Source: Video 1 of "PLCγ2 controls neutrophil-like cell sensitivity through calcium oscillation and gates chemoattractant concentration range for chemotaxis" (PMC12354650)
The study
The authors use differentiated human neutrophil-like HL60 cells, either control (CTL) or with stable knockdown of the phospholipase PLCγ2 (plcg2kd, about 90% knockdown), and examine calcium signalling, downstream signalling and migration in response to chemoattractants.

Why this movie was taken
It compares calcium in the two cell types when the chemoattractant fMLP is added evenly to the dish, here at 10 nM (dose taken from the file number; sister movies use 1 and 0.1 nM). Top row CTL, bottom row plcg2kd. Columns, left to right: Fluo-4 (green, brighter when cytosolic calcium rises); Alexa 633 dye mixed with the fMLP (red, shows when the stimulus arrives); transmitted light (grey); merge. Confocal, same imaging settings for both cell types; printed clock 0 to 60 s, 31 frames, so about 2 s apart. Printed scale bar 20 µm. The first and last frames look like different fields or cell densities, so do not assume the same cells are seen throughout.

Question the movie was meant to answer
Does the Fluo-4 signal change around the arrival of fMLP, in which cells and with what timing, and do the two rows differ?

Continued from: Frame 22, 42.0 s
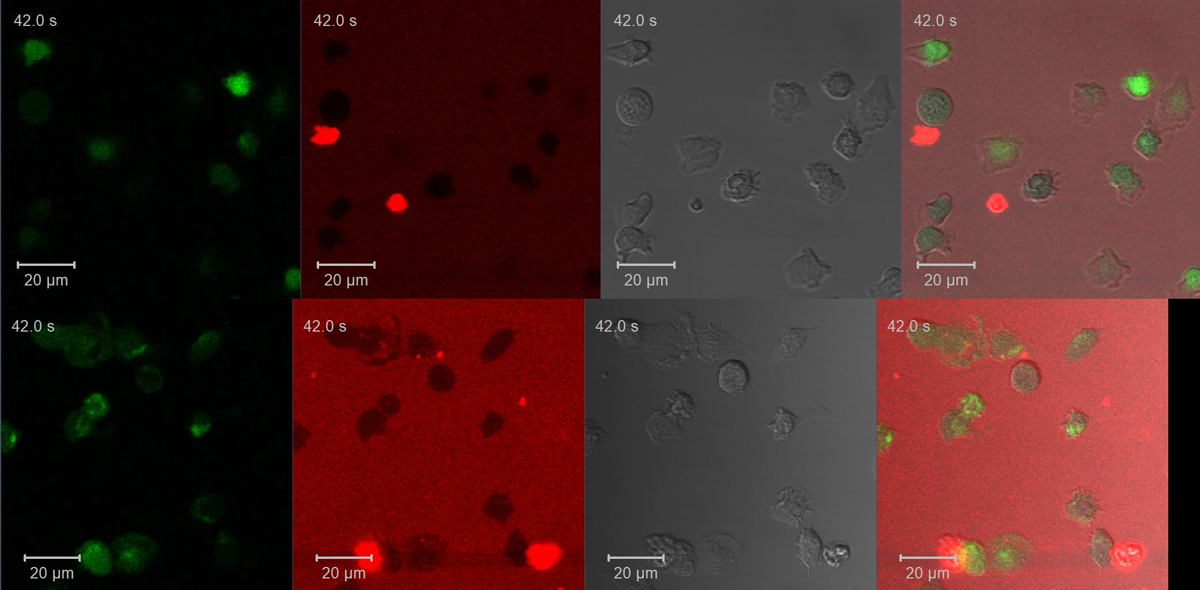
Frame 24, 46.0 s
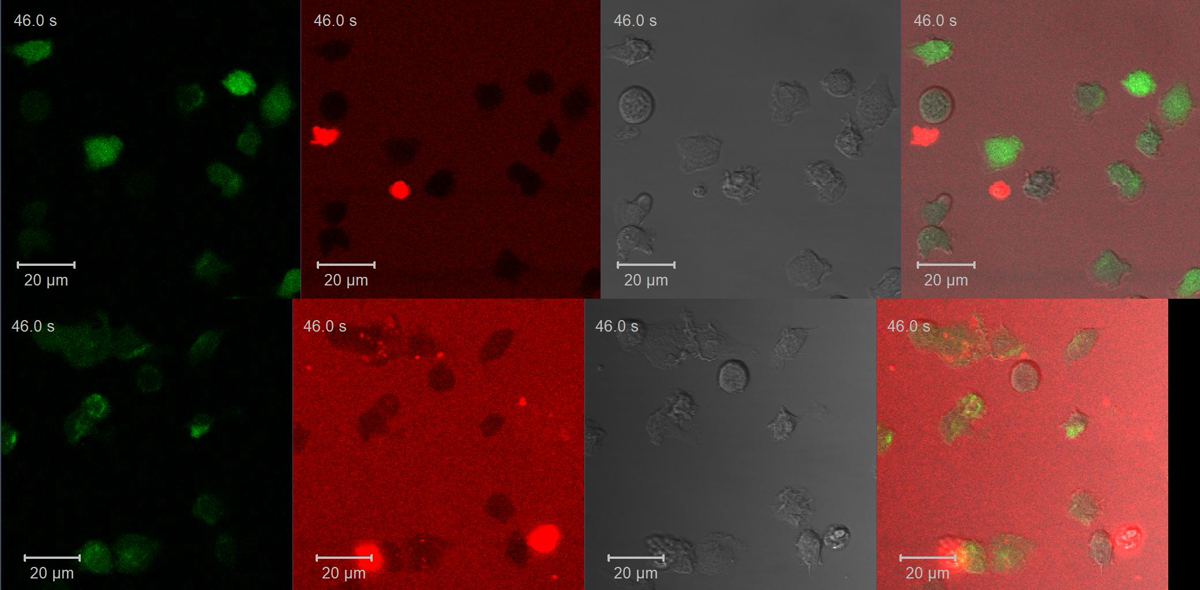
Control cells appear to switch calcium back on between 44 and 46 s, but a second release is unlikely. Fluo-4 jumps mainly in broad, spread cells, including those near the right and lower edges, just as their missing tracer silhouettes return. The large round cell's silhouette shrinks instead, and the ruffled central cell, which excluded tracer throughout, stays dim. This pattern fits a focal plane moving abruptly toward the glass and capturing more spread cytoplasm; a small calcium rise within it cannot be excluded.

The broad controls thus still hold substantial Fluo-4 near the glass, whereas the ruffled cell's earlier loss, with its silhouette intact, remains the better evidence of a real calcium fall.

The plcg2kd cells show no matching jump and mostly dim slightly. The tailed cell keeps its one-sided bright patch, making a single-frame flicker less likely. More tracer specks appear over the upper group, perhaps dye trapped beneath or between cells, or early fluid uptake. The rows shift focus at different times, so comparing late brightness between them is unsafe.

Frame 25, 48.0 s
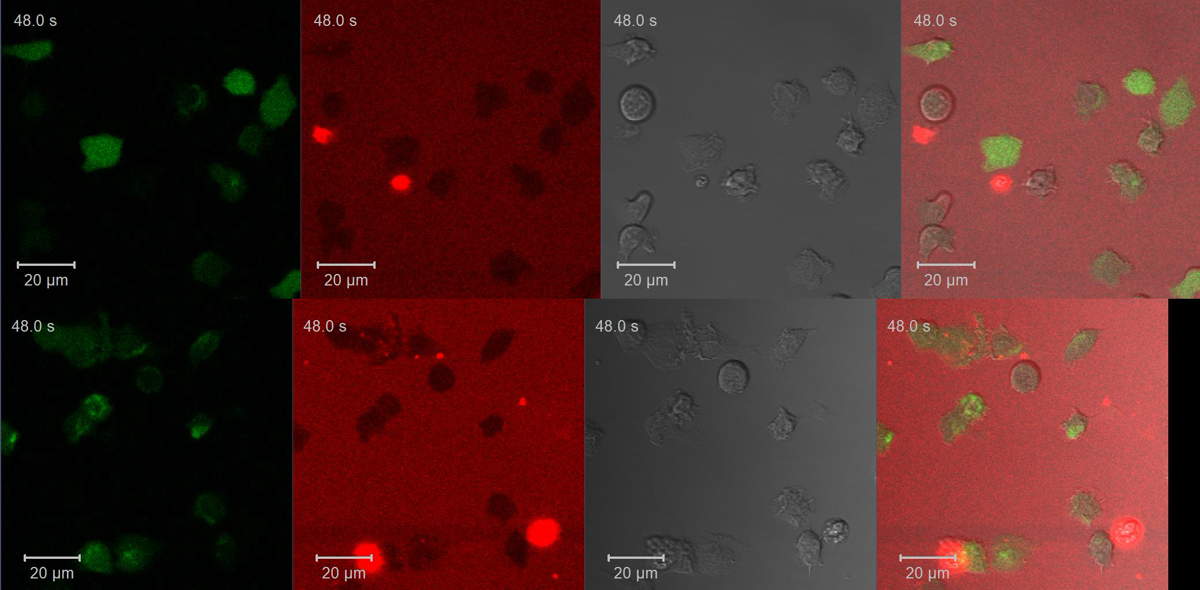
Neither population launches new calcium release; what this interval shows best is how differently the cells sit on the glass. Broad control cells, such as the one beside the ruffled central cell, keep a strong, even Fluo-4 signal over wider footprints. The ruffled cell's tracer silhouette shrinks and pales, and the large round cell's shrinks again. With the plane probably still moving toward the glass, this suggests that spread cells have broad, flat bases, while these two stand taller on smaller ones. The compact cell, until now the brightest control, loses about a third of its Fluo-4 in 2 s as its own silhouette pales, bringing it level with the broad cells; this sudden drop is more likely focus than abrupt calcium clearance. Dimmer, patchier Fluo-4 in other ruffled controls is likewise not clean evidence of clearance.

The plcg2kd plane seems to shift the other way: the round and spindle-shaped cells exclude tracer more sharply while several specks over the upper group fade. Those specks probably lie near the glass, favouring dye trapped beneath or between cells over fluid uptake. The tailed cell keeps its bright patch, so this local signal persists, though whether it reflects calcium or concentrated dye remains open.

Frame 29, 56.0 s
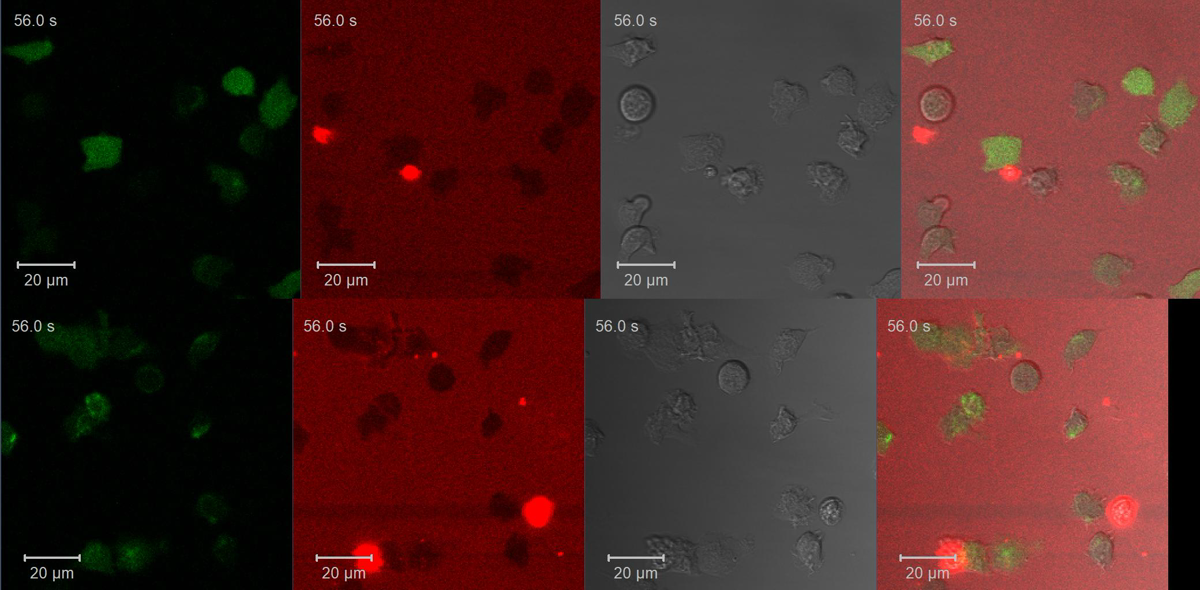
Neither population starts another calcium release, and nearly a minute after fMLP an uneven Fluo-4 signal declines slowly alongside modest edge remodelling. Among control cells, the broad cell beside the ruffled one keeps a square, angular footprint of nearly constant area and remains the brightest, its lower margin slightly concave, perhaps through local myosin-driven retraction. The compact cell is no longer exceptional: its Fluo-4 has slipped a little further and now resembles that of the broad cell at the right edge. Its spikes are less evident, but whether they were withdrawn or lie above the focal plane is unclear.

The plcg2kd cells likewise show no delayed surge. The tailed cell's bright patch shrinks and dims progressively after about 50 s rather than vanishing at once, as its tracer silhouette also weakens. Falling local calcium, redistribution of dye or focus could each explain this. The bright-rimmed cell keeps its ring.

The tracer-filled bodies drift against neighbouring cells in both fields, but contact brings no clear Fluo-4 rise and engulfment is not shown.

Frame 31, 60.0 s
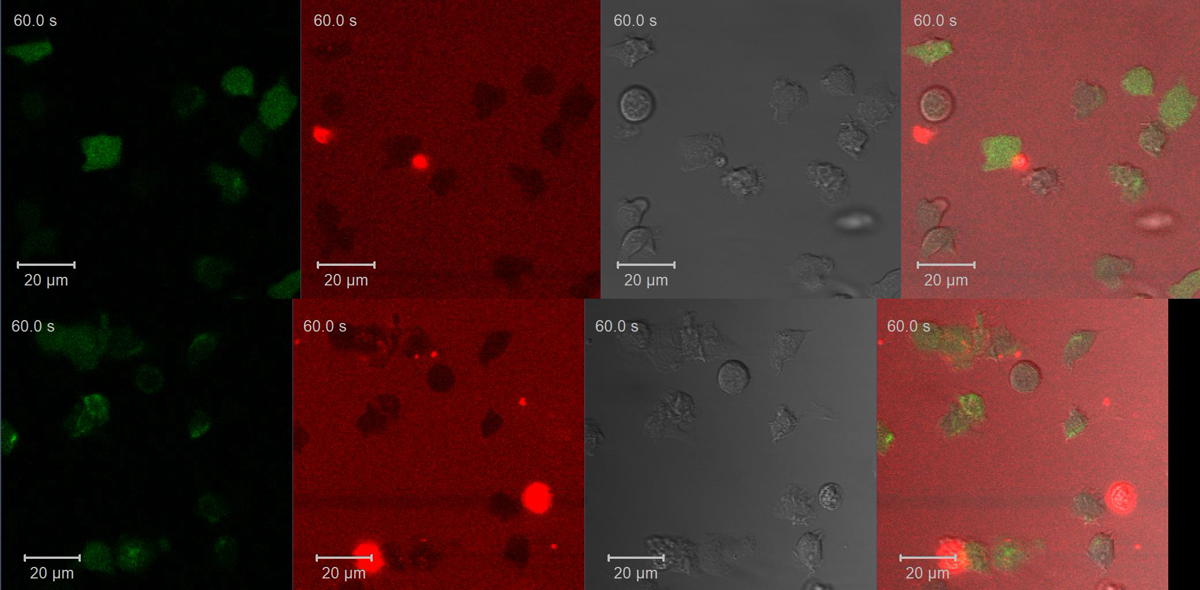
Both populations end the minute without a second calcium release. Control cells keep an unequal Fluo-4 signal: the broad cell stays bright, the compact cell has dimmed below it, and the tracer-filled body slides along the broad cell's margin without provoking a rise.

In the plcg2kd cells, the tailed cell's patch keeps losing peak brightness and becomes more diffuse, so its decline is sustained rather than a one-frame fluctuation. The bright-rimmed cell's ring becomes a patchier, more angular pattern, which fits dye-filled cytoplasm or organelles shifting around the nucleus as the cell reshapes.

Taken together, PLCγ2 knockdown spares a prompt calcium rise and edge remodelling. The knockdown cells are dimmer in absolute terms, but they start dimmer, and relative to their own baselines the early rises overlap: typically about five- to sixfold against six- to sevenfold in controls. Only the controls show silent cells switching on abruptly at 6 s. A contribution from PLCγ2 on top of PLCβ therefore remains possible but is not shown by these cells. Unequal fMLP arrival, dye loading and focus limit the comparison. The same knockdown recording also forms the lower row of the sister 1 nM movie, so whether these cells received 10 nM is uncertain.

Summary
FMLP binds Gi-coupled receptors, whose Gβγ activates PLCβ2/3 in neutrophils (PMC9630474). In neutrophils generally, IP3 then releases ER calcium and store-operated entry prolongs the signal. Both populations are at rest at 0 s, apart from one already bright plcg2kd cell. The tracer arrives at 2 s, slightly later across the plcg2kd scan, and many weakly attached cells disappear. By 4 s calcium rises in both. Two silent controls, a spiky cell and an elongated pair, switch on by 6 s; most controls peak at 6–8 s and some fade from 8 s. The plcg2kd cells rise from dimmer baselines, typically about fivefold; the large round one climbs until 10 s. Fluo-4 then declines unevenly. The elongated pair, which contracts into the ruffled central cell, falls to half its peak by about 17 s while still excluding tracer, good evidence of clearance. One dim plcg2kd cell brightens late, at 18–34 s. Cells in both rows ruffle, spread and reshape, so edge remodelling outlasts the peak and does not need normal PLCγ2 levels. Later rebounds, at 38–42 s in plcg2kd cells and 46 s in controls, mostly follow returning tracer silhouettes and probably reflect focus. No convincing second release occurs by 60 s.

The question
Partly answered. Fluo-4 rises after fMLP arrives: comparing 2 with 4 s shows onset within about 2 s in most retained controls and in plcg2kd cells across the field. Of 13 followed per row, 11 controls and all 13 plcg2kd cells at least double by 10 s, the dimmest plcg2kd cell only by a small absolute amount. Absolute peaks are lower in the knockdown, but so are baselines; fold rises (median about 6–7 in controls, 5–6 in plcg2kd) overlap broadly. No abolished or clearly reduced response is shown, though abrupt late recruitment at 6 s appears only in controls. Arrival, tracer level, dye loading, focus and cell loss differ between rows. The same plcg2kd recording is also used in the sister 1 nM movie, so its dose, and thus a matched comparison, is uncertain. Baseline-normalised traces from replicate, dose-matched fields are needed.

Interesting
1. A small round control cell becomes pear-shaped by 18 s and stays elongated, later tapering to a narrow knob, with Fluo-4 at its resting level. Shape change may need little calcium, perhaps using Gi, PI3K and Rac. Fairly sure of the observation, unsure of the mechanism. Test with BAPTA or PI3K inhibition while imaging an actin reporter and ratiometric calcium.

2. Calcium recovery differs between cells that keep their silhouettes: the control pair and spiky cell halve within about 8 s of peaking, the large round plcg2kd cell takes about 14 s, and the compact control has lost only about a third by 42 s. Pump activity, store-operated entry or receptor desensitisation may vary. Fairly sure they differ; the compact cell's abrupt drop at 48 s is probably focus. Test with ratiometric volume imaging and Orai or SERCA inhibitors.

3. Some plcg2kd cells show localised Fluo-4: a ring around a dark centre, a late one-sided cap in the rounded lower cell (about 18–38 s), and a patch in the tailed cell from about 40 s that fades after 50 s. This could be local calcium, organelle-trapped dye or thicker cytoplasm. Low confidence. Test with a cytosolic genetically encoded indicator, nuclear and ER markers, and a calcium-insensitive volume dye, in both genotypes.

